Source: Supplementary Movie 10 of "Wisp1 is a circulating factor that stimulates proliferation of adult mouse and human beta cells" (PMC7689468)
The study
The authors transplant islets from adult mice into the anterior chamber of the eye of recipient mice of different ages or genotypes, and ask whether the recipient's circulating environment, and Wisp1 in particular, affects the beta cells.

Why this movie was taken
It is one of a set checking the blood supply of the grafts, as vascularization could differ between recipients. Here islets from a 20-week-old mouse are in the eye of a postnatal day 16 recipient lacking the Wisp1 gene (Wisp1-/-); companion movies show Wisp1+/+ recipients. Live confocal imaging in an anaesthetised mouse, single panel. Green: CFDA SE, a cell tracer loaded into the islets (the file description calls it insulin, but the dye is not insulin-specific). Red: rhodamine-dextran, marking blood vessels. The file has 5 frames; the authors describe 7-10 consecutive frames, and the methods give z-sections every 300 nm, so it is unsure whether frames are depths or times. No clock; interval and time since transplantation not stated for this movie. Scale bar 100 µm.

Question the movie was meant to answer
How are dextran-labelled vessels arranged relative to the green-labelled islet cells in this recipient, and does the view change across frames?

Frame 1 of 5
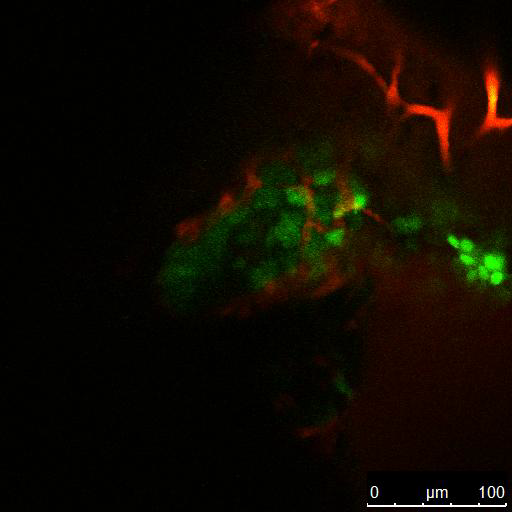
An islet graft lives by its blood supply: beta cells sense glucose and release insulin into capillaries running between them, and isolation cuts those vessels off. In the anterior chamber of the eye, grafts are known from other work to attach to the iris and to be revascularized by iris endothelium together with surviving donor endothelium (PMC8104082). Here adult islet cells sit in a young recipient lacking Wisp1, a secreted matrix-associated protein, so the test is whether blood still reaches them without host Wisp1.

In this plane it does, at least in part. The main graft, roughly 170 µm long, is a compact group of rounded cells retaining CFDA SE, a dye trapped inside cells that does not separate beta cells from other islet cells. Dextran lines its edges and runs in thin, branched segments between cells on one side, as expected of islet capillaries, while the core of the opposite end shows little. Brighter branching vessels outside it are probably iris vessels; no connection to the graft is visible in this plane. A thin dextran-filled segment leaves the graft toward a separate cluster of small, intensely labelled cells, perhaps dispersed islet cells. Diffuse signal around the iris vessels and in the space beside the graft could be leaked dextran or tissue background. Dimmer graft vessels may reflect depth rather than poor perfusion.

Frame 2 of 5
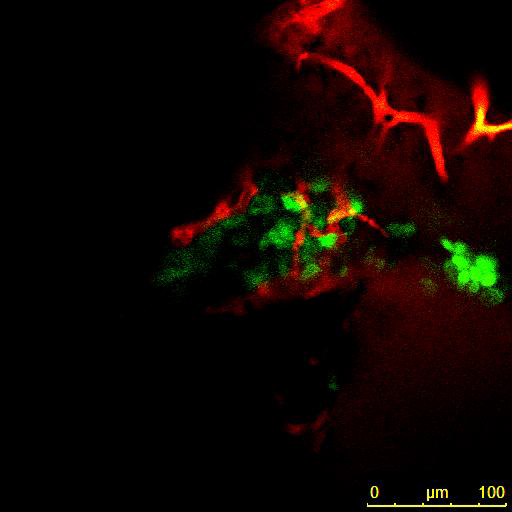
The graft's blood supply looks more continuous in this view. Dextran now fills an almost unbroken vessel along one edge of the islet, where the first view showed separate patches. A branched capillary between the labelled cells can be followed most of the way to the opposite edge, so blood plasma reaches the interior as well as the rim. The core of the far end still shows few vessels. The thin segment leaving the graft can be followed further, to a lone labelled cell or pair. It is beaded, with its two main beads about 6 µm apart at nearly the same points as before; red cells excluding dextran would be expected to move, so narrowings or bends out of the plane are likelier.

Outside, the probable iris vessels join around a small loop that was only partly ringed before, but none visibly connects to the graft. Dim cells beside the bright cluster also show better, partly because the cluster has moved in from the edge of the view. The iris vessels have shifted by about 10 µm but the graft and cluster by only 5-6 µm. This unequal shift fits tissue movement with a different focal plane better than vessel growth or cell division. Both signals are displayed with higher contrast, so their brightness cannot be read as increased perfusion or cell labelling.

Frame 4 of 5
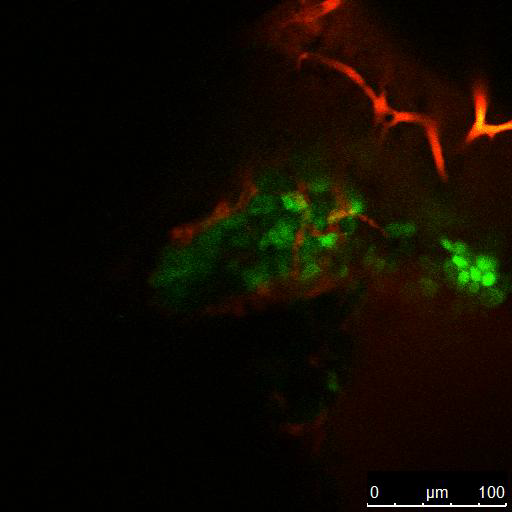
The graft and its blood supply show no change, because no new moment or depth has been sampled: the frame between is an exact repeat, and here even the fine noise grain coincides with the earlier view, so this is the same scan displayed with less contrast. The dimmer dextran therefore does not show falling perfusion. The identical capillary branches, iris loop and beads on the thin segment cannot count as evidence that the vessels were stable or that blood was still.

The new display does show more of the islet. Weakly labelled cells fill the far end, yet dextran still appears mainly along its borders, so that core is islet tissue with few detectable vessels here. The bright cluster resolves into separate rounded cells about 10 µm across, consistent with dispersed islet cells. Mixed signal also occurs inside an iris vessel far from the graft, so overlap within the islet need not mean labelled vessel walls.

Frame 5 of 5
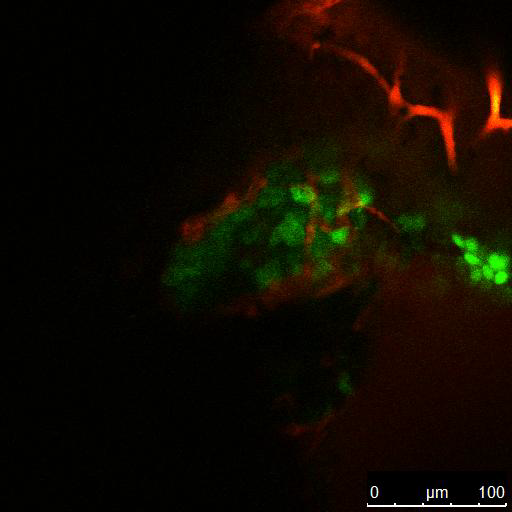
The islet keeps the same blood supply, and nothing here requires growth or remodelling. Graft, iris vessels and bright cell cluster move in the same general direction, the iris vessels by about 12 µm and the graft and cluster by 8-9 µm, so the tissue shifted and probably tilted or flexed a little, perhaps through eye or breathing motion, and the cells did not migrate. The dextran-filled vessel along the islet's edge stays almost unbroken. The small loop in the iris vessel is less clearly closed while a side branch beside it is clearer, and the dim cells around the cluster are fainter, which fits a slightly different depth.

Unlike the last interval, this is a distinct scan, yet the thin segment leaving the graft carries its two main beads at nearly the same points, with slightly shallower gaps. That argues for fixed narrowings or bends in this vessel over passing red cells, so flow is not shown.

Dextran still branches between cells in one half of the islet and mainly borders the far end, with no visible link to iris vessels. Plasma thus reaches this graft without host Wisp1, but whether vascularization matches Wisp1+/+ hosts needs the companion movies.

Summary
Beta cells sense glucose in, and release insulin into, the capillaries running between them, so a grafted islet must be supplied with blood again. In frames 1-5, a compact graft about 170 µm long holds CFDA SE-labelled cells. Dextran lines its edges and branches between cells in one half, while the far end is bordered by vessels but shows few inside. Brighter vessels outside, probably in the iris, come near without visibly joining it. A thin segment leaves the graft toward separate labelled cells.

The five frames hold only three distinct scans: frame 3 repeats frame 2, and frame 4 is the same scan displayed with less contrast. Frame 2 gives a more continuous edge vessel and a more closed iris loop than frame 1. In frame 5 the tissue returns to within about 3-4 µm of its frame 1 position and the iris loop opens again, but the edge vessel stays continuous. Iris vessels shifted more than the graft each time (about 10-12 versus 5-9 µm). This fits tissue motion with a change of depth, and gives no evidence of growth, sprouting or cell migration. No times can be given, because the frames have no clock and may be depths.

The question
The movie answers this partly. Dextran-filled vessels border the islet in every distinct scan and pass between labelled cells in one half, most clearly in frame 2. Plasma therefore reached this graft without host Wisp1, although donor cells could still supply Wisp1 and donor endothelium may form some vessels, as in other eye grafts (PMC8104082). The arrangement is essentially the same in all three scans, which differ by unequal tissue shifts and probable depth; the match of frames 2-4 is a repeat, not evidence of stability. Display contrast changes, so dextran brightness cannot be compared across all frames. The movie does not show flow, the host connection, or whether vascularization equals that in Wisp1+/+ recipients. In companion Movies 7 and 8, from Wisp1+/+ recipients, dextran vessels also enter the grafts and leave vessel-poor stretches, but these few planes differ in graft size and depth and cannot establish equality.

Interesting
1. Capillaries are sparse in the core of the far end. Revascularization could be incomplete there, leaving those cells less oxygenated, or depth could hide vessels. Vessel-poor stretches in Wisp1+/+ grafts mean the pattern cannot be assigned to loss of host Wisp1. Confidence is moderate for the pattern and low for the cause. Deep z-stacks, later CD31 staining and a hypoxia probe would test it.

2. The separate rounded cells are much brighter than most graft cells within the same frames. They may be dispersed islet cells that loaded more CFDA SE, donor cells that left the graft (seen along iris vessels in other eye grafts, PMC6890581), or phagocytes that took up labelled material; division could dilute dye in the graft, but depth also dims it. The difference is clear, its cause uncertain. Insulin, macrophage and EdU labelling would help.

3. The iris vessel encloses a gap of about 6 µm (clearest in frame 2, only partly ringed in 1 and 5). A small mesh or crossing vessels is the likelier reading: pillars of intussusceptive (splitting) remodelling are typically 1-2.5 µm wide, and a zebrafish study classed gaps above 4 µm as meshes (PMC10706262). A widened pillar in a young eye remains speculative; high-resolution stacks repeated over days, with endothelial labelling, would decide.

